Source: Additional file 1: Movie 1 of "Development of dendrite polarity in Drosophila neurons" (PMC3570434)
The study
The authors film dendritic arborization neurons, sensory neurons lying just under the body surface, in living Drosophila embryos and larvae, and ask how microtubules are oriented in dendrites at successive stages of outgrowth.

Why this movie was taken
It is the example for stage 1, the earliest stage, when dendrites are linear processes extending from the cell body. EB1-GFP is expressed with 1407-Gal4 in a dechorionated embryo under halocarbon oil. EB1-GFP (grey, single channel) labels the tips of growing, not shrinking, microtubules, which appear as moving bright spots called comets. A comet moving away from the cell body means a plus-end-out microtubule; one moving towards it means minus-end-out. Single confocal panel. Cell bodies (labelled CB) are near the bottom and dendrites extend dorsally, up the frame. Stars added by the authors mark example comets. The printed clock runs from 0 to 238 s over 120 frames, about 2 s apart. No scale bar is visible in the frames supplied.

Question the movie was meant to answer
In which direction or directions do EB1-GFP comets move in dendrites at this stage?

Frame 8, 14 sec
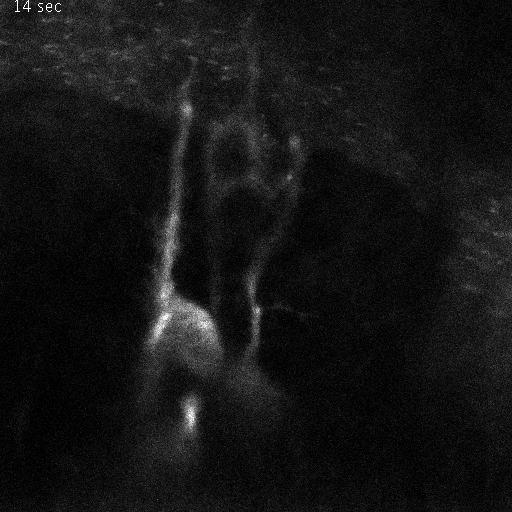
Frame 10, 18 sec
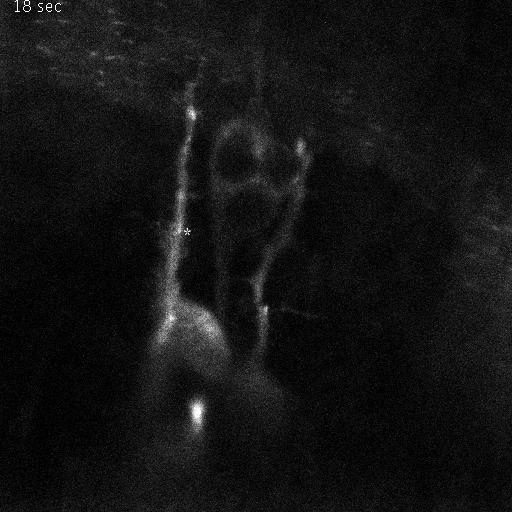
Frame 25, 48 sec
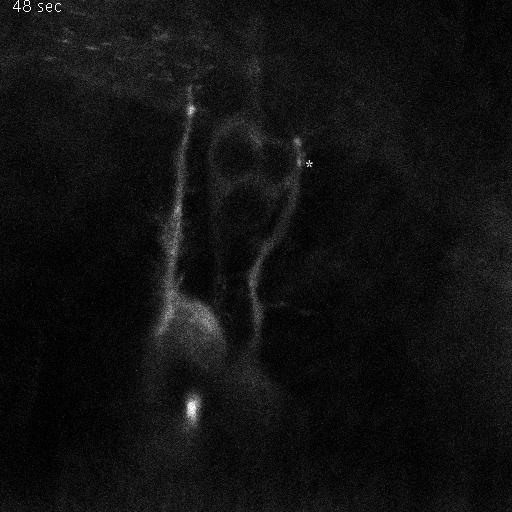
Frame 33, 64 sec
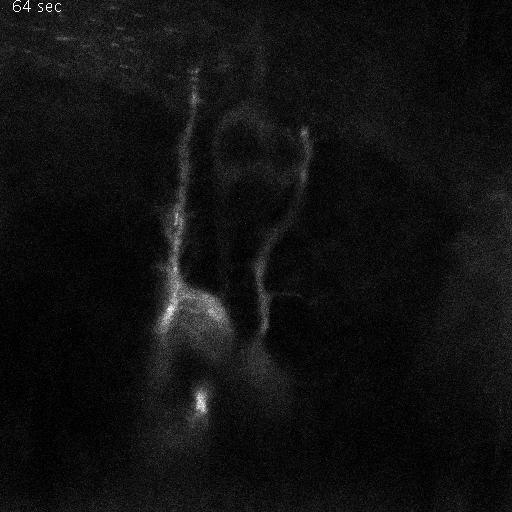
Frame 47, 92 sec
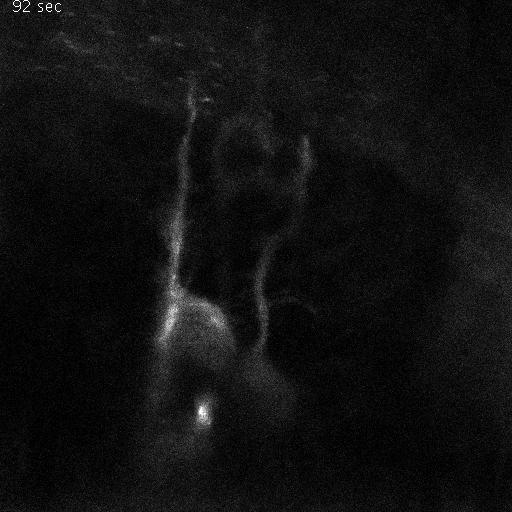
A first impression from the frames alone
The dendrite tip may be a repeated source of inward-growing microtubules. Seen: the distal end of the fainter dendrite holds a compact EB1 signal that stays put while at least two EB1 spots separate from its soma side and run inward (about 22-32 s, then 36-80 s, starred 46-60 s). The brighter dendrite also keeps a distal EB1 spot that rides with the shaft, although none of its comets was traced from it. Known: work on another animal's growing sensory dendrites described a microtubule-organizing site near the growing tip that supplies minus-end-out microtubules. Inference: a similar tip-associated site for nucleation, or for rescue of shortened microtubules, could seed the inward bias at this earliest stage, before polarity is settled. Two departures from one tip are few, and comets could enter from deeper in the tip or start by rescue.

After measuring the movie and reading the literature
Some microtubules start near a growing dendrite's end
In one dendrite of a young fly sensory neuron, three of six inward-growing microtubule ends (two clear, one marginal) set out from a bright spot near its far end, against about one of six in its neighbour, a behaviour already reported in worms and in related fly neurons.

The cause cannot be tested here: the movie has no nucleation marker, no depth information and no ablation. What can be tested is where growing microtubule ends start.

The first reader saw that the end of the fainter dendrite holds a lasting EB1 signal from which comets run back toward the cell body. That is correct. After alignment, the kymograph shows three tracks leaving its soma side, at about frames 10, 16 and 61. The first two beat every time-shifted control; the third does not beat the highest and fades where a neighbouring cell touches the shaft. The second, starred by the authors, passes that contact and stays in the dendrite, so the spot most likely belongs to the dendrite.

Two details change. The other dendrite's bright spot is not its tip, since the shaft continues past it. And comets do leave it: one outward from frame 16, one inward from frame 43.

The counts limit the claim. In the fainter dendrite 3 of 6 inward comets start within 10 pixels of the spot (p=0.013), or 2 of 5 without the marginal one (p about 0.07). In the brighter dendrite it is about 1 of 6, no enrichment. These were counted by eye, in one animal. Movie 2 shows similar tracks in both dendrites, one weak and two just after a stage jump. Movie 3 shows no repeated tip departures; several comets start at or near branch points. The paper finds 40-50% minus-end-out microtubules at this stage, so there is no general inward bias to explain.

A distal site that starts microtubules is the likeliest account, at about 55%. Restart of shortened microtubules looks the same with EB1. Comets rising from depth also remain possible, because the fainter dendrite's visible end hooks and meets the epidermis.

The source paper scores direction, and I found no passage on start points; its Fig 2A shows a similar subterminal spot without comment. The finding is in print elsewhere. Liang and colleagues (PMC7375809) described an organizing centre near the growing dendrite tip in C. elegans and report EB1::GFP kymographs of a similar site in outgrowing Drosophila class I vpda dendrites; they also cite work placing inward and outward growth at one site in fly dendritic growth cones. A later paper addresses tip-based microtubule organization in fly class IV dendrites. This movie adds a small dorsal-neuron example. The departures are real; the idea is plausible, unproven here, and already known.

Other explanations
1. Rescue or restart of existing microtubules that had shrunk back to the distal region (about 22%). EB1 marks only growing ends, so this cannot be separated from nucleation; nothing here argues against it.

2. Comets coming up from depth where the dendrite turns out of the focal plane (about 15%). For: the visible end hooks sideways at frames 84-88 and meets the obliquely cut epidermis. Against: the brighter dendrite's spot has in-plane shaft on both sides and still shows departures both ways. Cannot be tested without depth.

3. The distal spot belongs to the neighbouring ring-shaped cell (about 5%). For: a ring arm touches the shaft at s of about 55, comets also run in that arm, and C fades there. Against: B crosses that point and stays on the shaft.

4. Drift, focus or display artefact (about 3%). A and B move relative to a nearly stationary tip and beat every time-shifted control; C does not beat its highest control.

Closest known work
NEAREST: PMC7375809 (Liang et al. 2020, eLife; passages opened). SAME: EB comets leave a site near the tip of the outgrowing dendrite, inward along the shaft and outward to the tip. It states evidence for a similar site near the tip of outgrowing Drosophila class I vpda dendrites, with EB1::GFP kymographs (Fig 1 supplement 1D, Video 2; read as legends, not viewed). Its discussion cites Yoong et al. 2020 (not opened) for anterograde and retrograde growth from one site in the dendritic growth cone of Drosophila sensory neurons. LEFT AS NEW: a dorsal-cluster example from few events, with other inward comets starting mid-shaft.

PMC13739272 (Spectraplakin/Shot, eLife; passages opened): transient tip-based microtubule stabilization in early class IV dendrites, and evidence for a separate transient nucleation mechanism. Differs in cell class and stage.

PMC7067398 and PMC11703082 (abstracts only): gamma-tubulin at dendrite branch points in Drosophila sensory neurons.

PMC11128279 (passages opened): gamma-tubulin complexes in larval and pupal dendrite growth; no tip site in the passages read.

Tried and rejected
Automated ridge filter: recovered A and B clearly and C only just (1.68; threshold 1.53, null maximum 1.63), but at slopes of 1 px/frame it also fired on drift of the stationary spot, so its outward and slow hits were not used. It therefore gives no unbiased count of start points. First registration of movie 2 split the image and was redone. Rejected: the reader's claims that the brighter dendrite's spot is its tip and that no comet leaves it. Tested and not found: enrichment of start points at the brighter dendrite's spot (1 of about 6, p=0.44) and repeated tip departures in movie 3. Not run: start-point counts in movie 2, any scoring of movie 6, speeds in micrometres (no pixel size). Cannot be run from the files: nucleation marker, depth stack, tip ablation.

